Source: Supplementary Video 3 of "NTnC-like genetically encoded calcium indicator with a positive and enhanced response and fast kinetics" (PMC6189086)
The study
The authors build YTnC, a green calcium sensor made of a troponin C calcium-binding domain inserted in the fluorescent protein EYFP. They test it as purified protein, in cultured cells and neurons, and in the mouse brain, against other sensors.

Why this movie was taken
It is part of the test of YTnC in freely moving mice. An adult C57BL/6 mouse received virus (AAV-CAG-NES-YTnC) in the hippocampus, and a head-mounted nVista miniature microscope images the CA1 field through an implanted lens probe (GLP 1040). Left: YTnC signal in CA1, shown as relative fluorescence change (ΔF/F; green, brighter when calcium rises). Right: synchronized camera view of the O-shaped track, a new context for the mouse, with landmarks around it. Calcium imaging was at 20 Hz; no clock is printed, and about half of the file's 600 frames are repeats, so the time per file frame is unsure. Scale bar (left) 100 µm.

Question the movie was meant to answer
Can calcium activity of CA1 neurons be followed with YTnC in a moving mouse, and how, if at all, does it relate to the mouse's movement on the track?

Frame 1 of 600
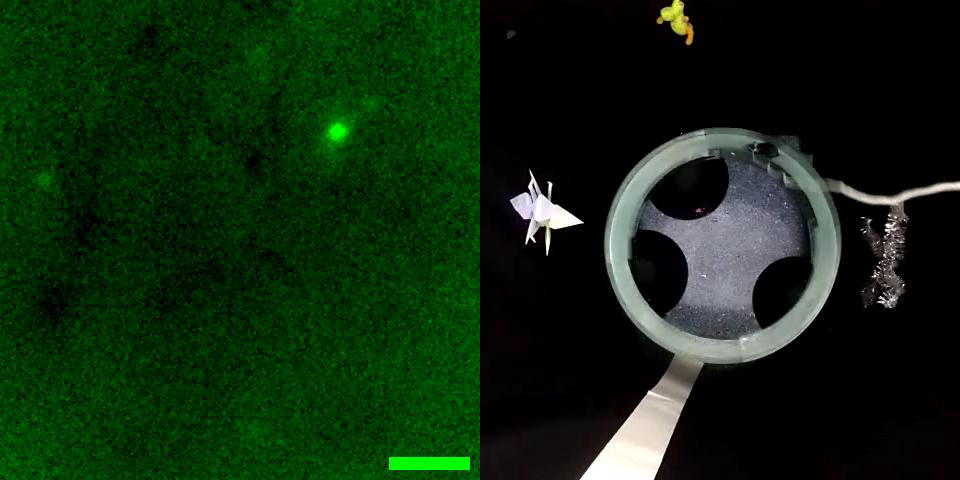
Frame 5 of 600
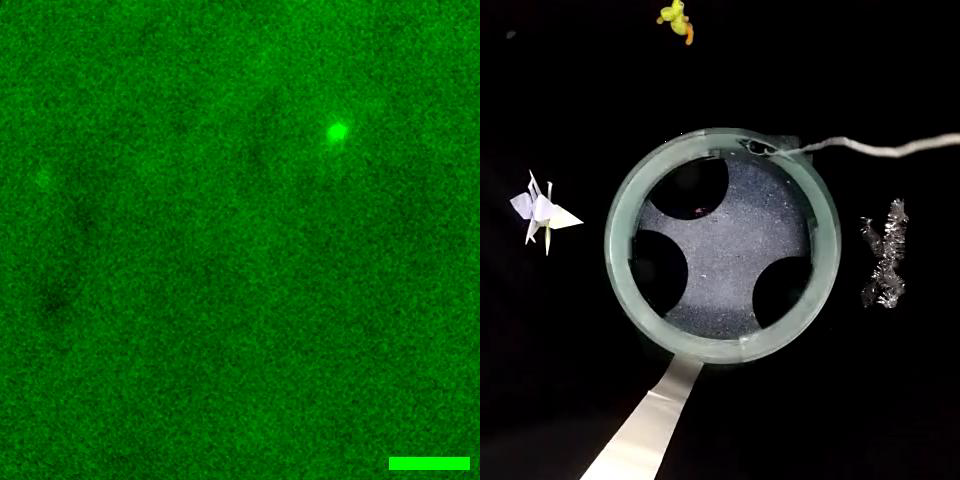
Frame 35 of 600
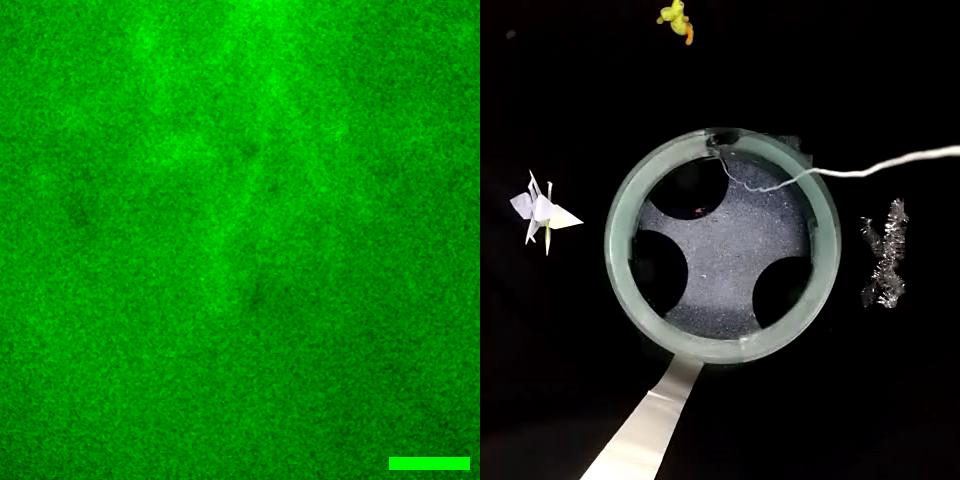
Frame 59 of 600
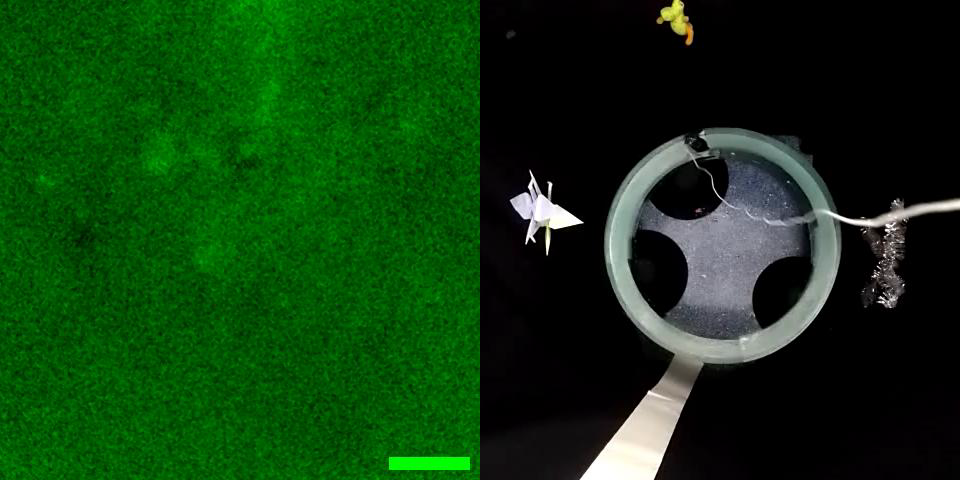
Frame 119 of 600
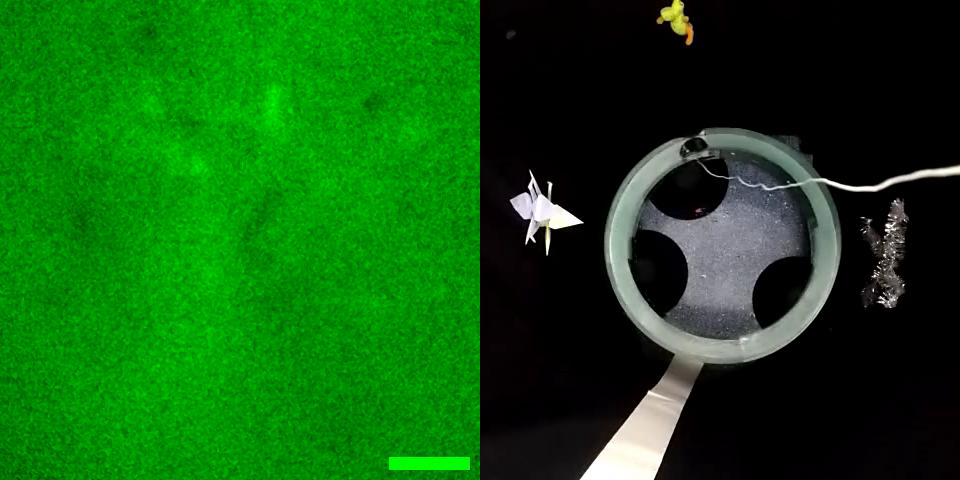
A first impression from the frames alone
Some neurons appear as dark spots before they are seen to fire. Seen: a dark patch lies at the far-edge cell's site at frames 1, 206, 219 and 299, well before its first clear transient near 331, and again at 564-599. The toy-side cell's site is a compact dark spot through about 154-308, turns bright by 342 and again at 411-428, and is dark at 599. Established: ΔF/F goes negative wherever the reference includes activity. Inference: because darkness comes before firing as well as after it, a post-burst calcium undershoot, bleaching or lasting inhibition triggered by the burst is unlikely. A reference that averages in later activity is the best reading. If so, dark spots mark labelled silent cells, and those that never brighten here may be cells active in parts of the recording not shown. The notes describe dark spots mostly after activity, so this is a stronger test than they offer.

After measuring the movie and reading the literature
Dark neuron spots come from averaging the clip
Nerve cells that look dark before they light up in this movie most likely do so because each pixel was compared with its own average over this same short clip, which already includes the later flash.

The test that would settle this, a low-percentile baseline applied to raw fluorescence, cannot be run because only the processed clip is available.

Some CA1 somata do look dark before they flash, but fewer than the finding suggests. Of 13 dark spots found automatically, 5 are dark before their first brightening in the clip and 8 brighten first. Of the reader's three cells, only the far-edge cell has a long dark spell before its first event. It lies 18 to 33 grey levels below its surroundings at frames 1, 206, 219 and 299, where random sites seldom pass -13. It brightens at 331-483, then darkens again. Dark patch and bright soma share a footprint (r = -0.97 to -0.98). Even this cell rises to about zero at frames 25-65. The toy-side cell already brightened at about 18-59, so its long dark spell lies between events. The first cell starts bright.

The supplement says F0 is each pixel's intensity averaged over time. The pixels show which time. When the clip is averaged, local structure nearly vanishes: SD 0.056, against about 6 in single frames and 1.7 in either half. Among 2,512 windows the flattest is frames 2-600, with 1-600 almost equal. So the reference is this clip, to within a few frames. A cell that fires in the clip must then be drawn below zero while quiet. A temporal filter would do something similar, but the lower-right cell holds its quiet level for 300 frames. The zero mean is seen; that F0 was computed on the exported clip is inferred.

The reader's main inference is therefore supported for this movie. The extension is not: 13 of 13 dark spots brighten within the clip, so here dark spots do not mark cells active only elsewhere. In Supplementary Video 2 sites also go from dark to bright, but no averaging window is flat and at least one spot never brightens, so a longer reference is possible there.

One measurement stands against a pure baseline account. The far-edge cell ends 14 levels deeper than before its burst, beyond all 150 null sites, and field brightness does not predict it. Three other cells shift by +7.8, -3.4 and -6.9. One cell and one event cannot separate undershoot from drift or earlier weak activity.

The paper gives the formula; its text and Fig. 6 do not mention dark cells, and Supp. Figs 10-12 could not be displayed. The nearest paper opened, PMC8032960, reports that F0 choice shapes results. What remains is a caution: darkness in a mean-normalised clip is not evidence of inhibition.

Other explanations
R1. Post-burst undershoot or inhibition as the main cause: about 3%. For: far-edge shift -14; 3 of 4 cells slightly lower after than before. Against: 5 of 13 spots are dark before their first brightening in the clip, though firing before the clip started is unseen; the flat mean suffices. An added undershoot in the far-edge cell: about 6-10%, untested.
R2. Bleaching as main cause: under 3%. Against: spots start dark and brighten. A small drift is possible (the paper says YTnC is slightly less photostable than GCaMP6s).
R3. Lateral motion or vessel edges: under 5% for the four cells with footprint tests. Likely in places such as (251,164), which fluctuates fast beside dark/bright neighbours (inference); that spot is one of the 5 of 13.
R4. Clipping: rejected for the key frames.
R5. Temporal high-pass filtering, which also gives zero mean: not supported. The lower-right cell's quiet level stays at about -10 over frames 11-310 (slope 0.6 per 100 frames, null SD 3.1), where a filter would relax to zero. One cell only.
R6. Reference from the longer session, so persistent dark spots mark cells active off-clip (reader's extension): about 2% here; the mean is flat over this clip and 13 of 13 spots brighten in it. Possible in Supp. Video 2: best window SD 3.44 vs 10.7 single frame, and (115,189) never brightens (max -1.9).

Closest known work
Nearest: PMC8032960 (opened, passages), a comparison of F0 methods. Same: the choice of F0 alters apparent activity, and negative amplitudes can come from it ('initial' F0 under bleaching). Differs: not a mean F0, not dark somata before firing.
PMC6189086 (source, opened): gives the mean F0. Differs: does not say over which frames, nor mention dark cells.
PMC9205633 Minian (opened, passages): minimum projection subtracted, per-cell baseline. Differs: no dark-spot statement.
PMC8815790 (opened, passages): median or density-peak baseline; about contamination.
PMC7084697, PMC8775446, PMC4221229, PMC4770289: opened by word search only; CA1 nVista work, no dark-spot statement in passages returned.
Left as new: only the measurement that this particular clip was referenced to its own mean. That mean-F0 makes resting ΔF/F negative is established knowledge.

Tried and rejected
Could not be run: low-percentile F0 on raw fluorescence; firing outside the clip. Set aside: lateral motion, saturation, bleaching or undershoot as common cause, temporal high-pass filter, field brightness as cause of the far-edge late drop, off-clip cells. Not used as evidence: depth vs peak over 13 spots (Spearman 0.57, p = 0.04) and depth vs mean activity, both expected from a zero mean. Supp. Video 1: two circled cells stay above surroundings (min 3.3 and 6.9), one other cell dips to -0.5; two-photon cortex, weak control. First version of this report called 1-600 the exact best window; the finer scan puts 2-600 slightly lower, so the claim is now 'to within a few frames'.

